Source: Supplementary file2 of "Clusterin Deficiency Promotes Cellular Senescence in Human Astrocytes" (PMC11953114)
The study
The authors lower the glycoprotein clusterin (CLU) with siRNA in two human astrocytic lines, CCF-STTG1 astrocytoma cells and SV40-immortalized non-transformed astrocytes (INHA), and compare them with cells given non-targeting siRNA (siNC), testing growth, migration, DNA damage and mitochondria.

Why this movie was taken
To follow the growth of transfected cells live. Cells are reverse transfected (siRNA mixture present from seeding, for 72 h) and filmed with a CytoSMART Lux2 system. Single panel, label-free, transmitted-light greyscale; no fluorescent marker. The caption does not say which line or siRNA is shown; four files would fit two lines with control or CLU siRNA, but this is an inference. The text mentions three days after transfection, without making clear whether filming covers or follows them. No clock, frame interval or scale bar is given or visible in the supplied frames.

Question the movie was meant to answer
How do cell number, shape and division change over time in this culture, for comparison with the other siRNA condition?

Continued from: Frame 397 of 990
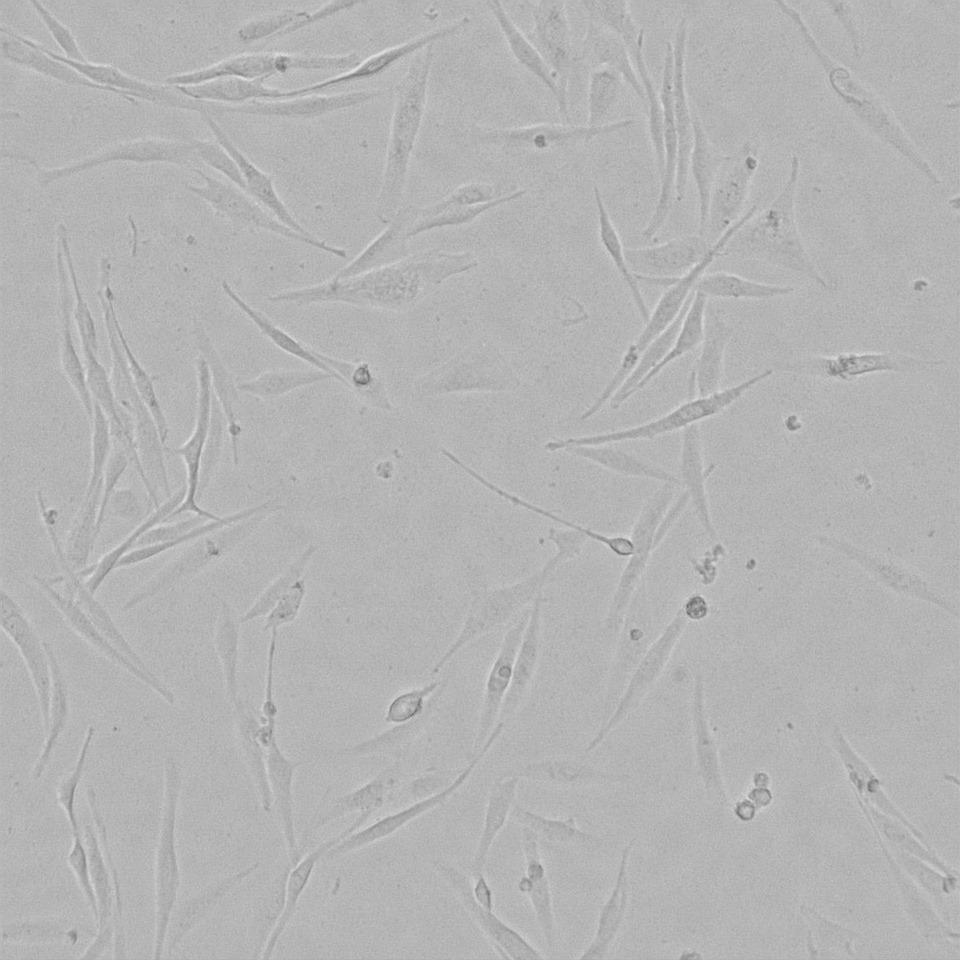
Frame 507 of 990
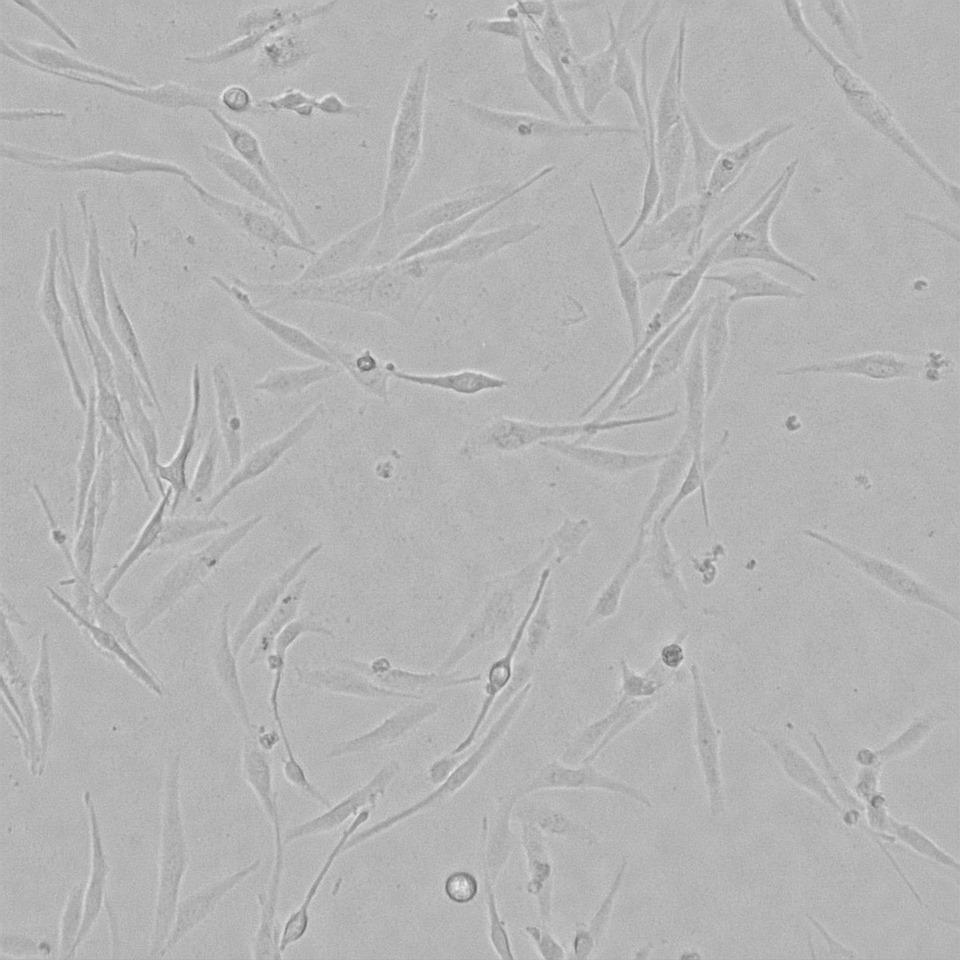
The culture now divides often, and its daughters usually return to spindle form promptly. The lemon-shaped cell below the centre was mitotic: it becomes a pair of blebbing lobes, which soon spread into two parallel spindles. The long-tailed cell beside the central spindles also rounds and splits into two equal spheres, but recovery there is slow, with one daughter staying round much longer than its sister. A neighbour just below it rounds, divides into two equal cells and respreads, and a spindle beside the dense granular body does the same later.

The long spindle at the right-hand crossing keeps a thin process while its body rounds and divides. One daughter then seems to re-extend along that track, suggesting that retained adhesions guide respreading and preserve alignment. The earlier lower-right pair has also respread.

A new sphere at upper left probably marks further mitotic entry. A larger one near the bottom slides in from the field edge already round, so it is only loosely attached; mitosis or detachment could explain it. The dense granular body at lower right stays round, consistent with death. The far-right spindle's granules now sit at its tip, so they were probably carried on its surface or expelled. Without matched counts, this shows active proliferation but not its dependence on clusterin.

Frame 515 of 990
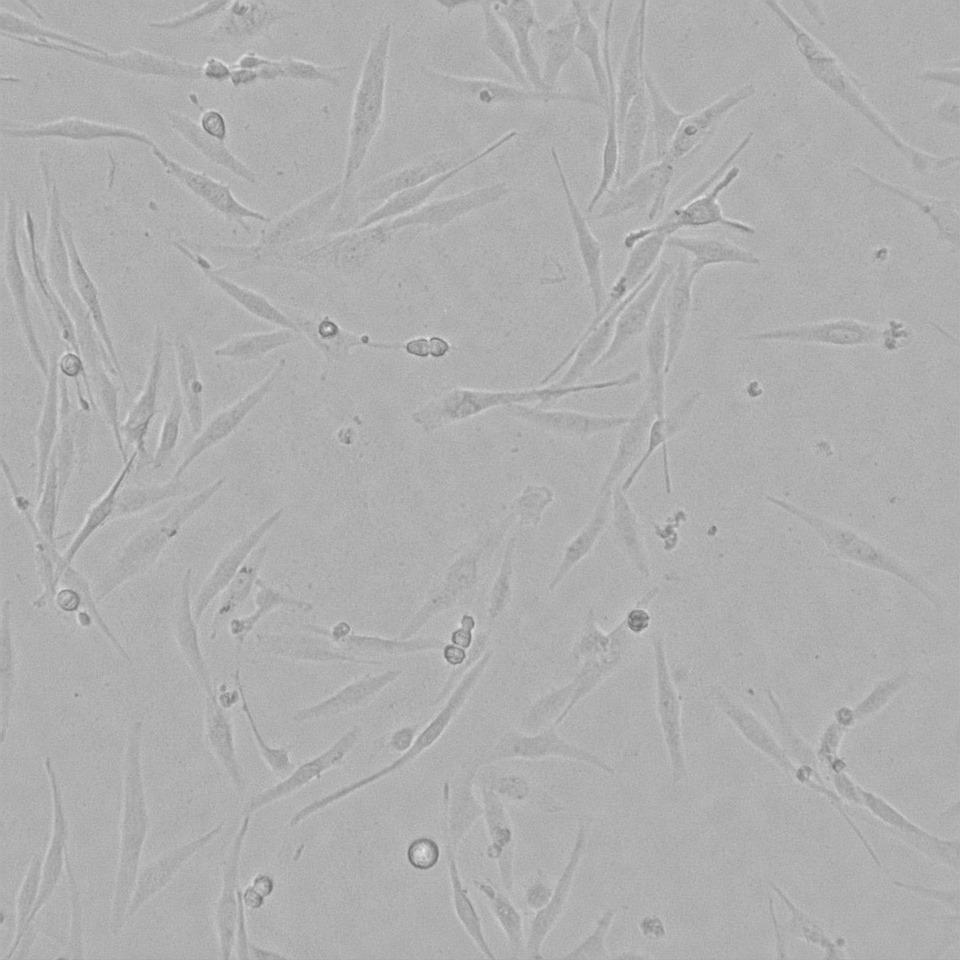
Several cells pass through mitosis almost together. The bead-tailed spindle left of centre bulges into a lemon, then splits into two lobes, and the long spindle below centre draws its arms into knob-ended stubs before dividing. Both are still undivided shortly before the end, so the final cleavage is fast compared with the rounding. Their daughters line up along the mother's old axis; in other cells, retraction fibres left on the matrix orient the mitotic spindle this way. The third knob below centre is probably the retracted arm, though a three-way division is possible.

The bottom-left spindle rounds and divides too, and the upper-left sphere apparently becomes two lobes among its crowded neighbours. Two left-bundle cells and an upper-left spindle have newly rounded, while a branched cell at upper right contracts, probably entering mitosis. This clustering may reflect partial synchrony or chance.

The large sphere near the bottom has not divided, so delayed mitosis or detachment now competes with normal mitotic entry.

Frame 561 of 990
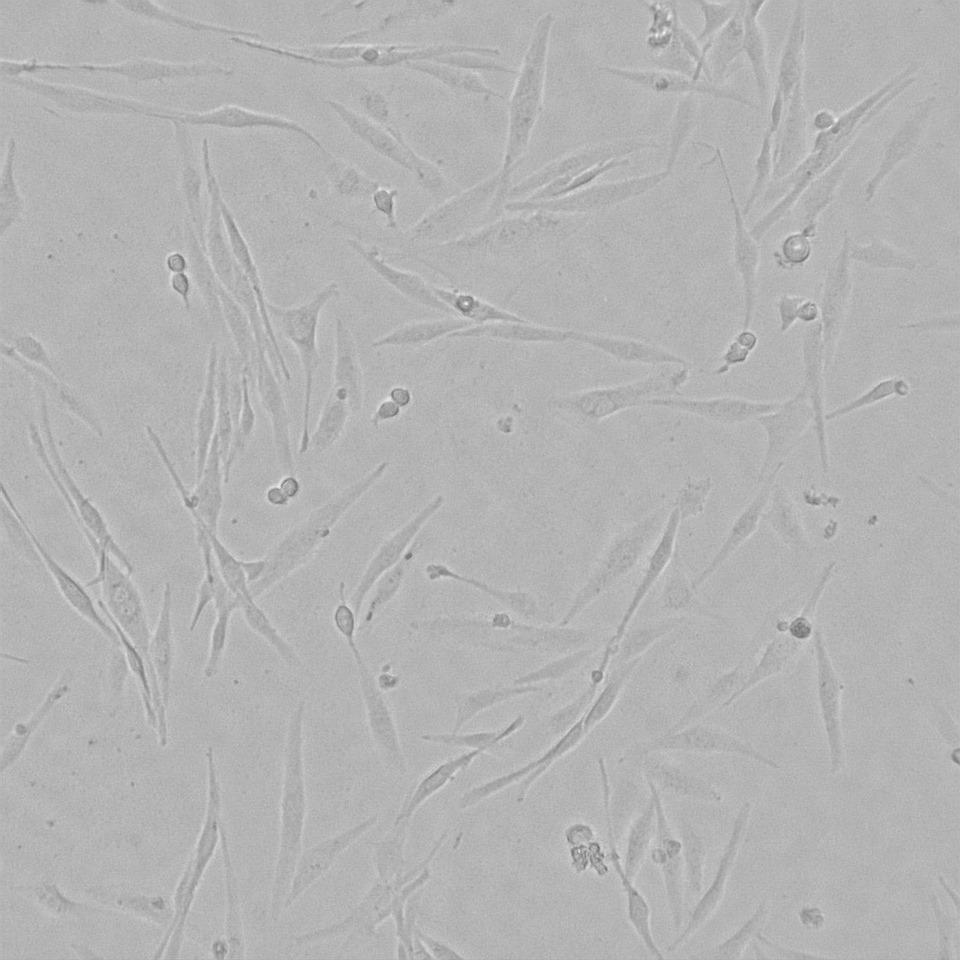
The population has entered a run of frequent, mostly successful divisions. The two sets of lobes near the centre quickly flatten into paired spindles along the mothers' old axes. The third knob below centre yields no separate cell, so the three-way division I raised is now unlikely.

Other spindles repeat the cycle. One below centre rounds, with a faint bar perhaps marking its metaphase plate, then splits and respreads. Beside the open centre, two more collapse into spheres and each gives two daughters, still round. The contracting branched cell at upper right and a neighbour also appear to round and divide.

The large sphere near the bottom stays round far longer than these, then abruptly becomes a cluster of granular lobes. Blebbing exit from a prolonged mitosis and apoptosis after mitotic arrest both fit, and respreading or shrinkage would tell them apart. At upper right a spindle has rounded into another large sphere, with debris beside it, which has not divided. A knobbly body at the top edge is similarly ambiguous.

Proliferation outweighs visible death, but the field has shifted, swapping cells at its edges, so raw counts cannot measure growth.

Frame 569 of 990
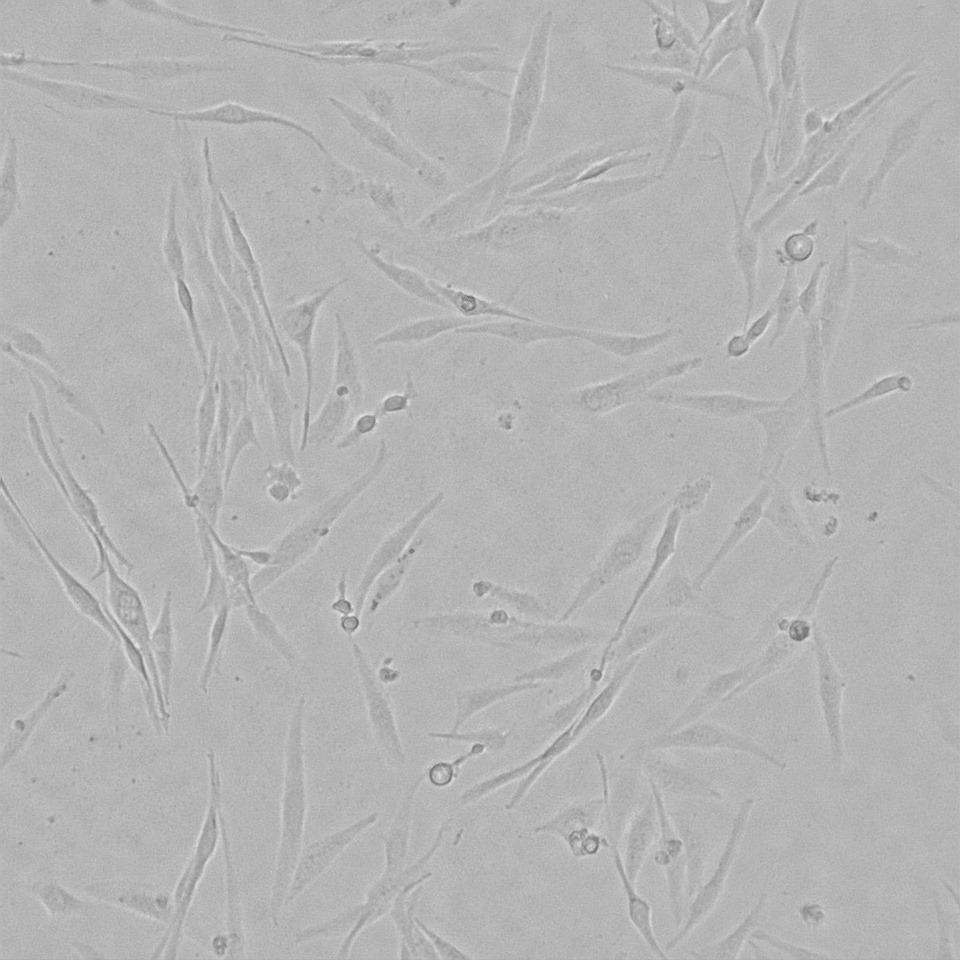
The newborn daughters are rebuilding their adhesions and polarity, while new divisions follow. Beside the left bundle, two round daughters draw out into slender spindles lying end to end. The pair to their right moves apart more slowly, each daughter sending thin processes outward. Adhesion remnants along the mother's old axis probably help guide this, as actin-driven protrusion resumes once CDK1 activity falls.

Below the centre, the lemon-shaped cell becomes a bright-rimmed sphere and then two lobes, so its division is rapid. A spindle further down rounds into a similar sphere with a knobbed tail, probably entering mitosis.

In the granular cluster near the bottom, a flat, spreading cell emerges with compact lobes still on it. Delayed, blebbing mitosis now looks more likely than apoptosis, though its number of viable daughters is unclear.

Another pair, beneath the left bundle, becomes strongly lobed on one side; vigorous blebbing during respreading or early death both fit. The large sphere at upper right remains round.

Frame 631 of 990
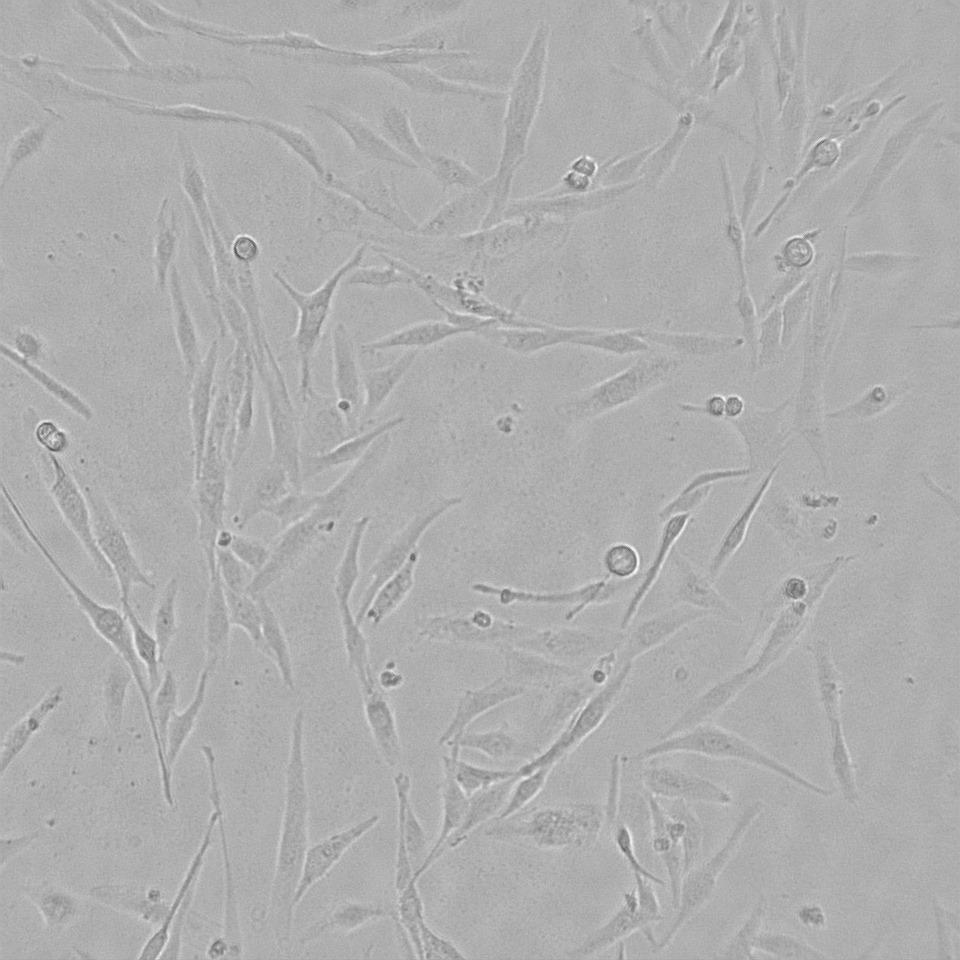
Division continues at a brisk pace, but two cells depart from the usual course. The sphere below the centre splits into equal daughters that soon flatten. The long upper-left spindle rounds, divides and regains two slender bodies end to end, so adhesion recovers quickly after cleavage. Late in the interval, two more spheres on the upper and right-hand spindles become pairs, while others have newly rounded.

By contrast, a spindle right of centre quickly contracts into a smooth sphere, still tethered by a thin strand, and stays undivided for some 50 frames, when its neighbours cleave within about 6 to 16. A faint bar across it is probably a metaphase plate, so active spindle-checkpoint signalling holding it before anaphase is the likeliest reading; failed adhesion or early death is less likely. The upper-right sphere has persisted longer still.

The granular cluster near the bottom becomes one broad, flat, granular cell, with no second daughter traceable. Mitotic slippage or failed cytokinesis, leaving a polyploid cell, is therefore plausible, but its nuclei cannot be resolved. The dense round body carried on the central spindle breaks into granules over that cell, as a dead remnant would. None of these cells alone indicates clusterin loss.

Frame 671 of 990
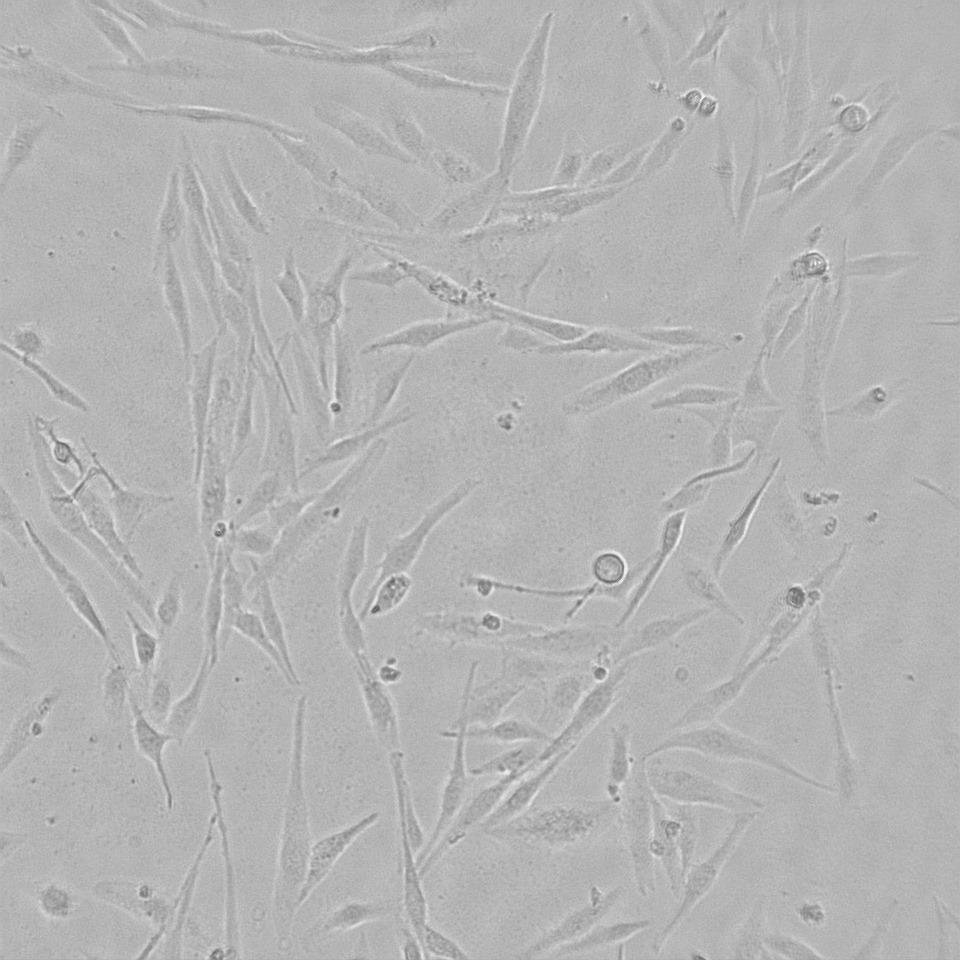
The dividing cells mostly recover quickly, and one shows how a mother's shape can guide her daughters. The long spindle at far left draws its body into a sphere while keeping a thin, beaded process, then divides. One daughter soon rebuilds a long spindle over that track; the other lies beyond the opposite side. Matrix-bound retraction fibres probably preserved adhesion sites along which actin-driven protrusion could restart, as shown in other cells (PMC7614879). The sphere in the left bundle and the pairs at upper centre and right also flatten, while a new pair forms near the top right.

Recovery is not always equal: just above the long spindle, one daughter spreads broadly while its sister stays compact, joined by kinked strands. These may be retraction fibres or a persistent cytokinetic bridge.

The tethered sphere right of centre remains undivided. Its faint bar persists and changes angle, as if a metaphase spindle were turning in place, which strengthens the case for mitotic delay. The long-lived upper-right sphere collapses into a smaller, dense, knobbly clump with debris around it; apoptosis now fits best, though delayed, blebbing mitotic exit is possible, as the earlier granular cell cautions.

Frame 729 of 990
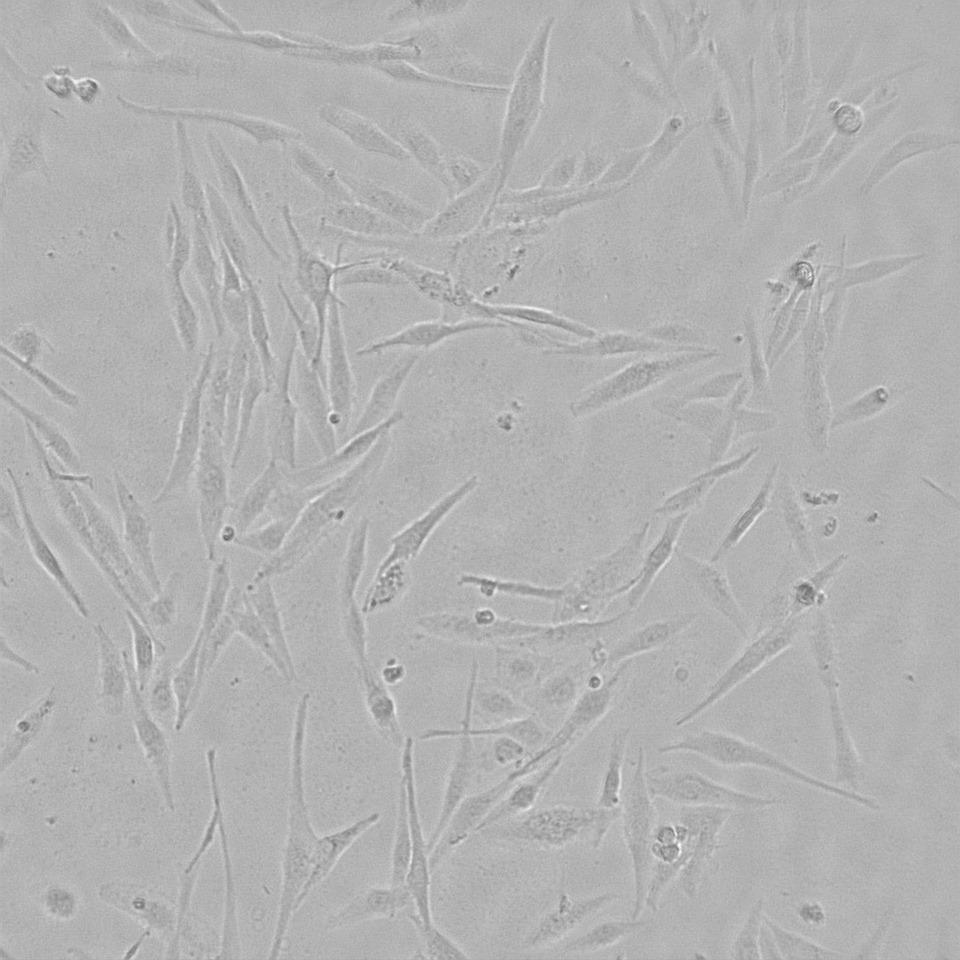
The tethered sphere right of centre finally divides, so its long rounding was a delayed mitosis rather than failed adhesion or early death. It becomes two elongated lobes early on, then two round ones, and these quickly lose their outlines as they flatten against the retained process. The checkpoint had probably been satisfied late. A broad, thin, granular sheet now lies there, but I cannot trace both daughters, so re-fusion after incomplete cytokinesis or an unseen second cell are both possible.

Other cells follow the quick course: one in the left bundle rounds, splits and respreads, and a pair at upper left appears only at the end. The compact sister at far left also spreads, so her recovery was slow rather than failed.

A round cell near the top right stays undivided throughout; mitotic delay or loose attachment could explain it. The knobbly clump below it breaks into dense pieces, favouring death there. Dark granules leave the central spindle for a thin, flat area above it, perhaps dragged by a spreading neighbour.

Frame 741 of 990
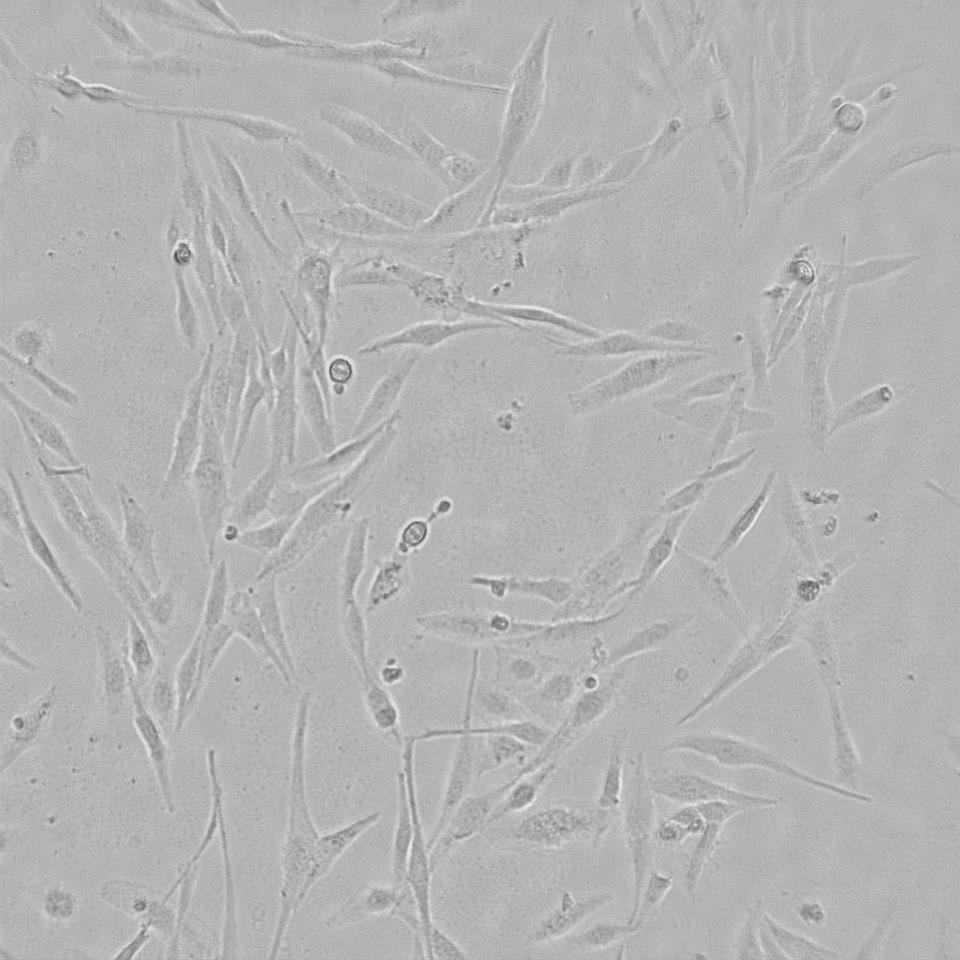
Two more spindles are entering mitosis, and each keeps its shape for about half the interval or longer before collapsing quickly. The bead-tipped spindle beneath the branched cell narrows, gathers its body at the beaded end while trailing a thin tail, and then becomes a bright-rimmed sphere. A faint bar across it is probably the metaphase plate; its position across the mother's old axis predicts division along that axis. Below the open centre, another spindle rounds between knob-ended stubs and shows a similar bar. Its granular lower part stays behind, so that was probably a separate cell or attached body. Neither cell has divided.

At upper left, the round daughters stay paired until late, then flatten into tapered bodies in line, presumably as adhesions re-form. A dark, round cell just appears in the left bundle; mitotic entry is possible. The upper-right sphere remains undivided, so delayed mitosis and loose attachment both remain open.

At lower right, a cell narrows and the compact lobes beside it separate, but I cannot establish a division there.

